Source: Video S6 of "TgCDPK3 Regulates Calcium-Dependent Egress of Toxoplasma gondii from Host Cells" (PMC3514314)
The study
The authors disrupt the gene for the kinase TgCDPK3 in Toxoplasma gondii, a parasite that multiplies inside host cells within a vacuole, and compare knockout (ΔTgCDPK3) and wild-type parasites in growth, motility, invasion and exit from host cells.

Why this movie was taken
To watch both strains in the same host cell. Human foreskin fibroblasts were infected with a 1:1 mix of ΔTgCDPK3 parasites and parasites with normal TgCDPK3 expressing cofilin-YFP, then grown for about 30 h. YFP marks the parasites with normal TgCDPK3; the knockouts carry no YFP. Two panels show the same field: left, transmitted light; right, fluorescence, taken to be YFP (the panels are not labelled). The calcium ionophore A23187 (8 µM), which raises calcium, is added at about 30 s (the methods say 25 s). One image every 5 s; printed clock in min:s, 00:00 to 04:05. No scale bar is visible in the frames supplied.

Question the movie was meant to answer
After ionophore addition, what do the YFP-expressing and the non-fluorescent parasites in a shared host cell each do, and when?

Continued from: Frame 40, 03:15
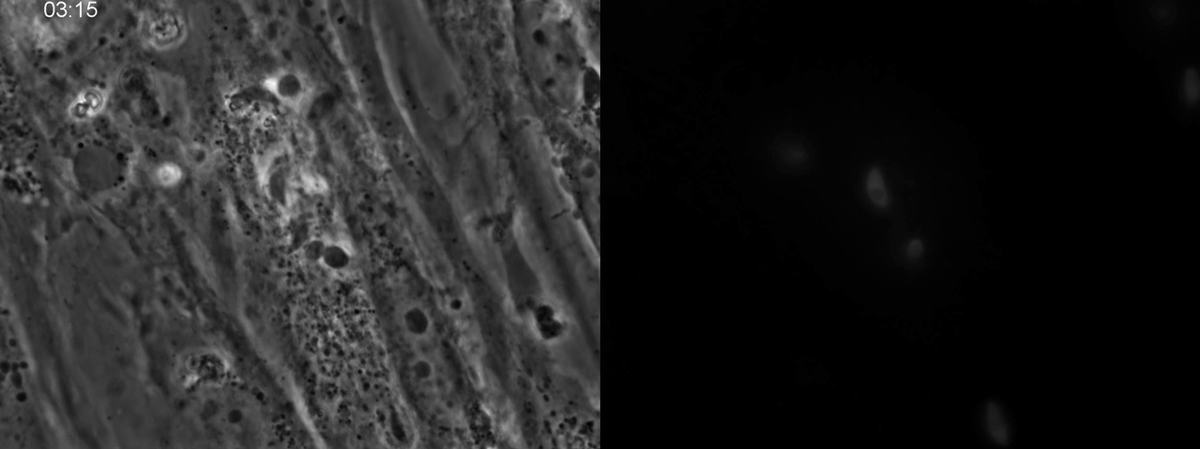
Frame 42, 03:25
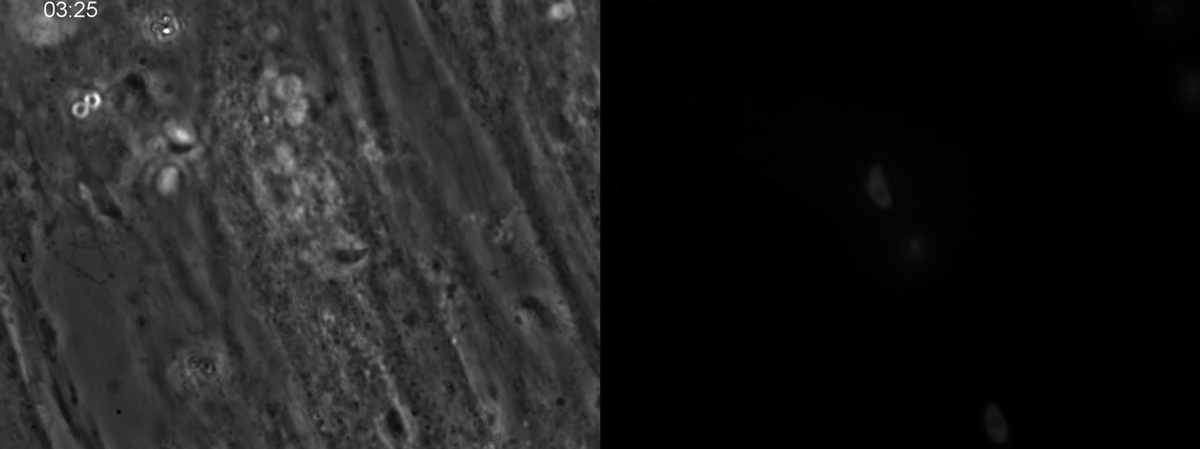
The knockouts keep mobilising while most remaining YFP parasites sit still, so activity near the old vacuoles now belongs mainly to the later-leaving strain. By 03:20 a second non-fluorescent parasite shows a round profile against the first at the upper end, so one has probably tipped upright. The one that lay stretched along the upper end at 03:15 has probably slid about a body length toward the host's flank. Another spindle is distinct beside the lower pair, perhaps also heading out.

The YFP parasite at the host's flank probably still lies there. At 03:20 a bright body with a weak trace of cofilin-YFP sits about half a body length farther outward, next to the first knockout, so this parasite has probably glided outward and risen out of focus, though some loss of signal is not excluded.

At 03:25 focus moves to another level: granules blur, while a dark crescent at the flank and a non-fluorescent crescent near the old vacuole sharpen. The flank crescent may be the YFP-traced body or the knockout arriving beside it. The other, earlier a dark oval beside a YFP parasite, is probably a knockout now lying partly above the monolayer. That supports true exit from the host cell without TgCDPK3, though height is not measured.

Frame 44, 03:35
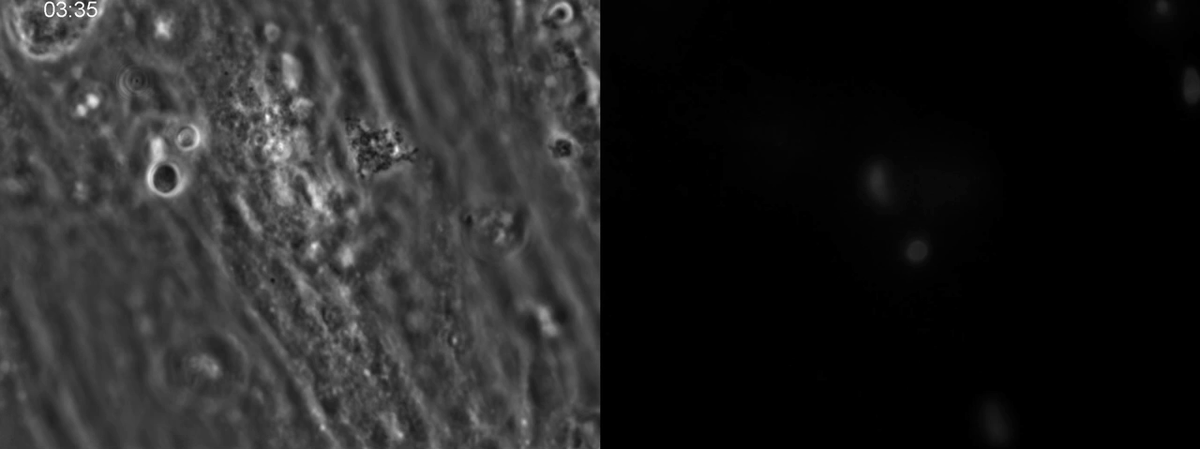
The parasites now sit at clearly different heights, with several tipped upright instead of gliding away. By 03:30 three bodies stand at the host's flank where there were two at 03:20; the newcomer is probably the knockout that had been sliding that way. Between 03:25 and 03:30 the non-fluorescent crescent near the old vacuole fills out into a full-length crescent while its surroundings stay at similar focus. This presumed knockout has probably lain flatter or slid partly free.

At 03:35 focus jumps upward. Two round, haloed bodies at the flank sharpen, with a brighter elongated one between them, while the fibroblast granules blur. These parasites probably stand above the monolayer, which strengthens the case for true host-cell exit. At most a very weak cofilin-YFP trace lies at the body nearest the host. It may be the YFP parasite last seen there, now far dimmer through height or loss of signal, or else a knockout; the movie does not settle this. A YFP parasite beside the old vacuole sharpens into a bright disc, as an upright parasite would.

Another YFP parasite near the old vacuole blurs in place, probably lying deeper. Rounding of the flank cells, rather than uprightness, remains possible.

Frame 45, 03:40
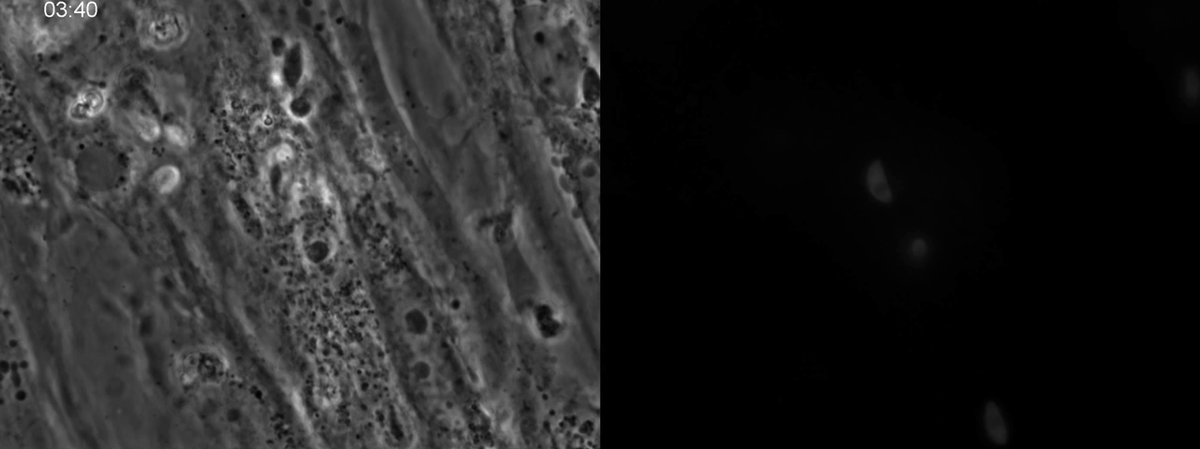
Most parasites have paused, but one presumed knockout has moved off. The non-fluorescent crescent that lay beside the rounded YFP parasite near the old vacuole until about 03:30 is gone from that spot as focus returns to the fibroblast granules, and only the YFP neighbour remains there. It has probably glided away, though its route is not visible yet.

The two upper knockouts reappear as a dark spindle and a dark round body close to where they were, so their earlier blurring was not departure. They are still at about host level, while the three flank bodies turn pale and diffuse, which supports the view that those have climbed above the monolayer. At most a faint cofilin-YFP trace lies at the one nearest the host, so its identity stays uncertain; the other two are presumably knockouts.

The YFP parasite lying deeper near the old vacuole sharpens into a slim spindle matching its cofilin-YFP, so it is intact and probably still within the host. Its rounded neighbour keeps a circular profile at both levels, consistent with an upright posture.

The fibroblast remains spread, so exit has not made it collapse, although its brighter, coarser interior suggests damage. Since both strains contain stationary parasites, this pause does not indicate a defect specific to the knockout.

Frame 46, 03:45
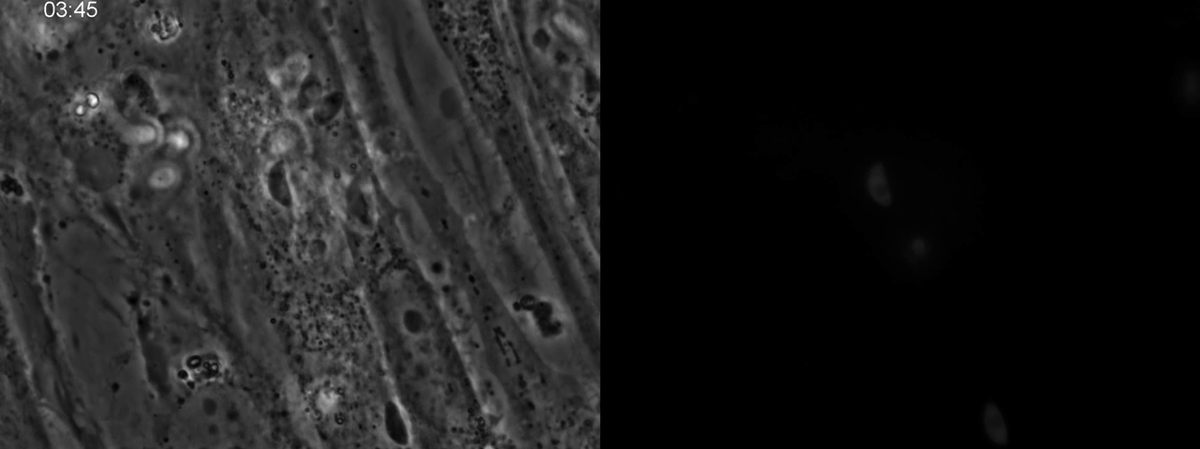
A presumed knockout shows up on the move while most other parasites hold their ground. At 03:45 a spindle without cofilin-YFP lies at the host's edge on the side away from the flank group, about a body length from where the non-fluorescent crescent vanished, so it is probably that parasite gliding along the edge, although the step between was not seen.

As focus drops toward the base of the monolayer, two TgCDPK3-expressing parasites prove to lie deep: the one near the old vacuole fills out into a dark, intact crescent matching its cofilin-YFP, and the distant one sharpens into a spindle. Their rounded YFP neighbour fades but stays circular, as an upright or higher parasite would. The three flank bodies remain pale and ringed, still probably above the cells, with no clear YFP.

The upper knockouts have changed or been joined by others. The earlier spindle turns pale, so it probably sits higher, while two dark bodies without YFP, one a plump crescent, appear beside it toward the host's edge. The round knockout may have tipped flat and slid about half a body length, but a dim shadow was already near the crescent's position at 03:40, so focus may simply have revealed a deeper parasite. Either way, more knockouts have probably left their vacuole than were visible before.

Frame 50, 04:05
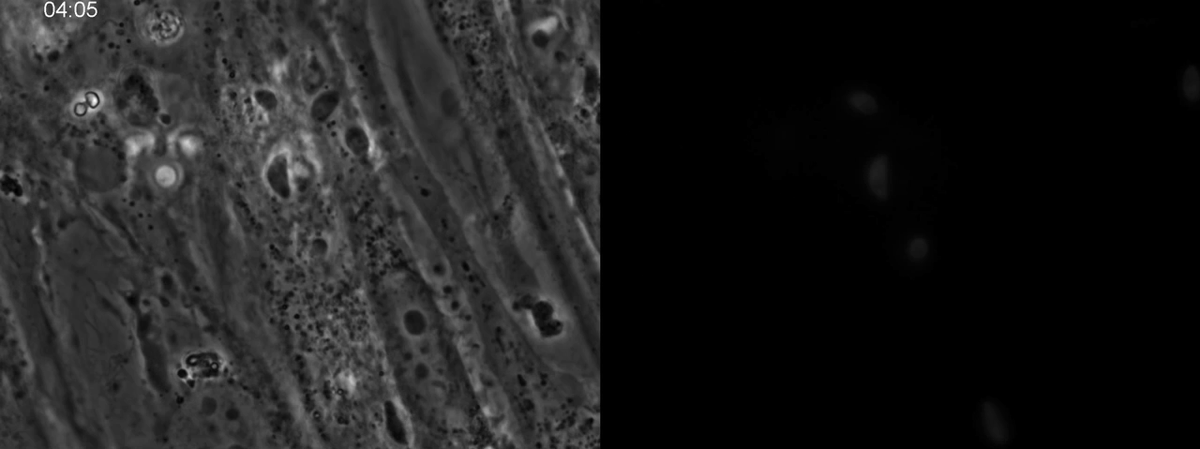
A presumed knockout travels actively along the fibroblast's edge, showing that parasites lacking TgCDPK3 can still move on their own. This body without cofilin-YFP is the spindle on the side away from the flank group. It sharpens by 03:55 and by 04:05 has shifted nearly one and a half body lengths since 03:45, mostly in the first 10 s and the last 5 s, as in intermittent gliding. The lowest flank parasite alternates between round and oval, perhaps twirling or rocking upright, although focus changes contribute.

A TgCDPK3-expressing parasite also enters view near the upper knockouts. Its YFP is faint at 04:00 and matches a dark spindle by 04:05. It may be any of the rosette's parasites that had left the focal plane; its route is unseen. A very weak YFP trace persists at the host-side flank bodies, so the parasite that faded there may still be among them. The other YFP parasites hardly move.

By the end, both strains have left their vacuoles, the YFP parasites roughly 30-60 s earlier. The gliding motor therefore does not need TgCDPK3. The order fits a kinase that speeds exit signalling, but the knockouts left only after the YFP parasites had broken into the shared host, so their delay here need not be the one they would show alone.

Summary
Toxoplasma parasites multiply inside a vacuole and leave actively. From other work, rising calcium activates kinases, micronemes secrete proteins that weaken membranes, and gliding drives the parasites out. Here, a fibroblast held a packed group of cofilin-YFP parasites with normal TgCDPK3 next to two groups of non-fluorescent parasites, presumably knockouts. All stayed at rest before A23187 (25-30 s) and showed no clear exit through 01:45, although defocus hid small movements. One YFP parasite slid out at 01:50, as another entered the field from elsewhere, and the rest of the rosette broke apart between 02:05 and 02:15. The host's cytoplasm then brightened relative to its neighbours and its granules stood out, probably a sign that the host had been breached. Non-fluorescent parasites followed, the first distinct at 02:25 and past the host's edge by 02:35, with more emerging from 02:50 to 03:15. Afterwards parasites of both kinds glided in bouts, paused, or probably tipped upright. By 04:05 a presumed knockout was moving along the fibroblast's edge. YFP stayed within the parasites that remained in focus, and the host remained spread.

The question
Partly answered. YFP parasites began leaving at 01:50, about 80 s after ionophore, and had scattered by 02:15. Non-fluorescent parasites were still grouped at 02:05. They appeared outside from 02:25, about 2 min after ionophore, and more followed from 02:50 to 03:15. The order is fairly clear: the knockouts leave about 30-60 s later, and their gliding does not require TgCDPK3. Whether they answered the ionophore by themselves is not shown, because the first one left only about 20 s after the YFP rosette broke open. In the authors' Video S3, knockouts without fluorescent partners stay packed to the end of the recording at 10:04, and elsewhere TgCDPK3 mutants begin to leave only after 3-4 min (PMC4063958). Help from the YFP parasites is therefore a strong explanation for this early exit. The exact delay is uncertain because focus jumps and disturbed cytoplasm obscured the knockouts around 02:10-02:25. Absence of YFP identifies them only indirectly, and this is one host cell. Neither calcium nor membrane rupture was measured.

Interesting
First, the knockouts emerged soon after the YFP parasites broke up their shared host's interior. The leavers may have torn membranes, or let potassium escape; a fall in potassium triggers microneme secretion in other work (PMC4223073), and could bypass the need for TgCDPK3. The sequence is fairly sure, the cause is not. Keep the knockouts with YFP parasites but hold potassium high in the medium, or pair them with YFP parasites lacking the perforin-like protein, using vacuole and host-leak markers.

Second, one YFP parasite left about 15 s before the rest of its rosette separated. Sister parasites may differ in calcium or secretion, or the first may have opened the way. The timing is fairly sure, the cause is not. Image a calcium indicator and the vacuole marker together during exit.

Third, parasites of both strains paused or showed round, haloed profiles after leaving, and several YFP parasites stayed near the old vacuole. One YFP parasite at the host's flank faded within about 15 s as it rounded, through height or loss of signal. Uprightness or twirling under sustained calcium is possible, but rounding and focus changes also fit. Moderate confidence in the pausing, low in the posture. Fast three-dimensional imaging, with and without ionophore washout, would test this.

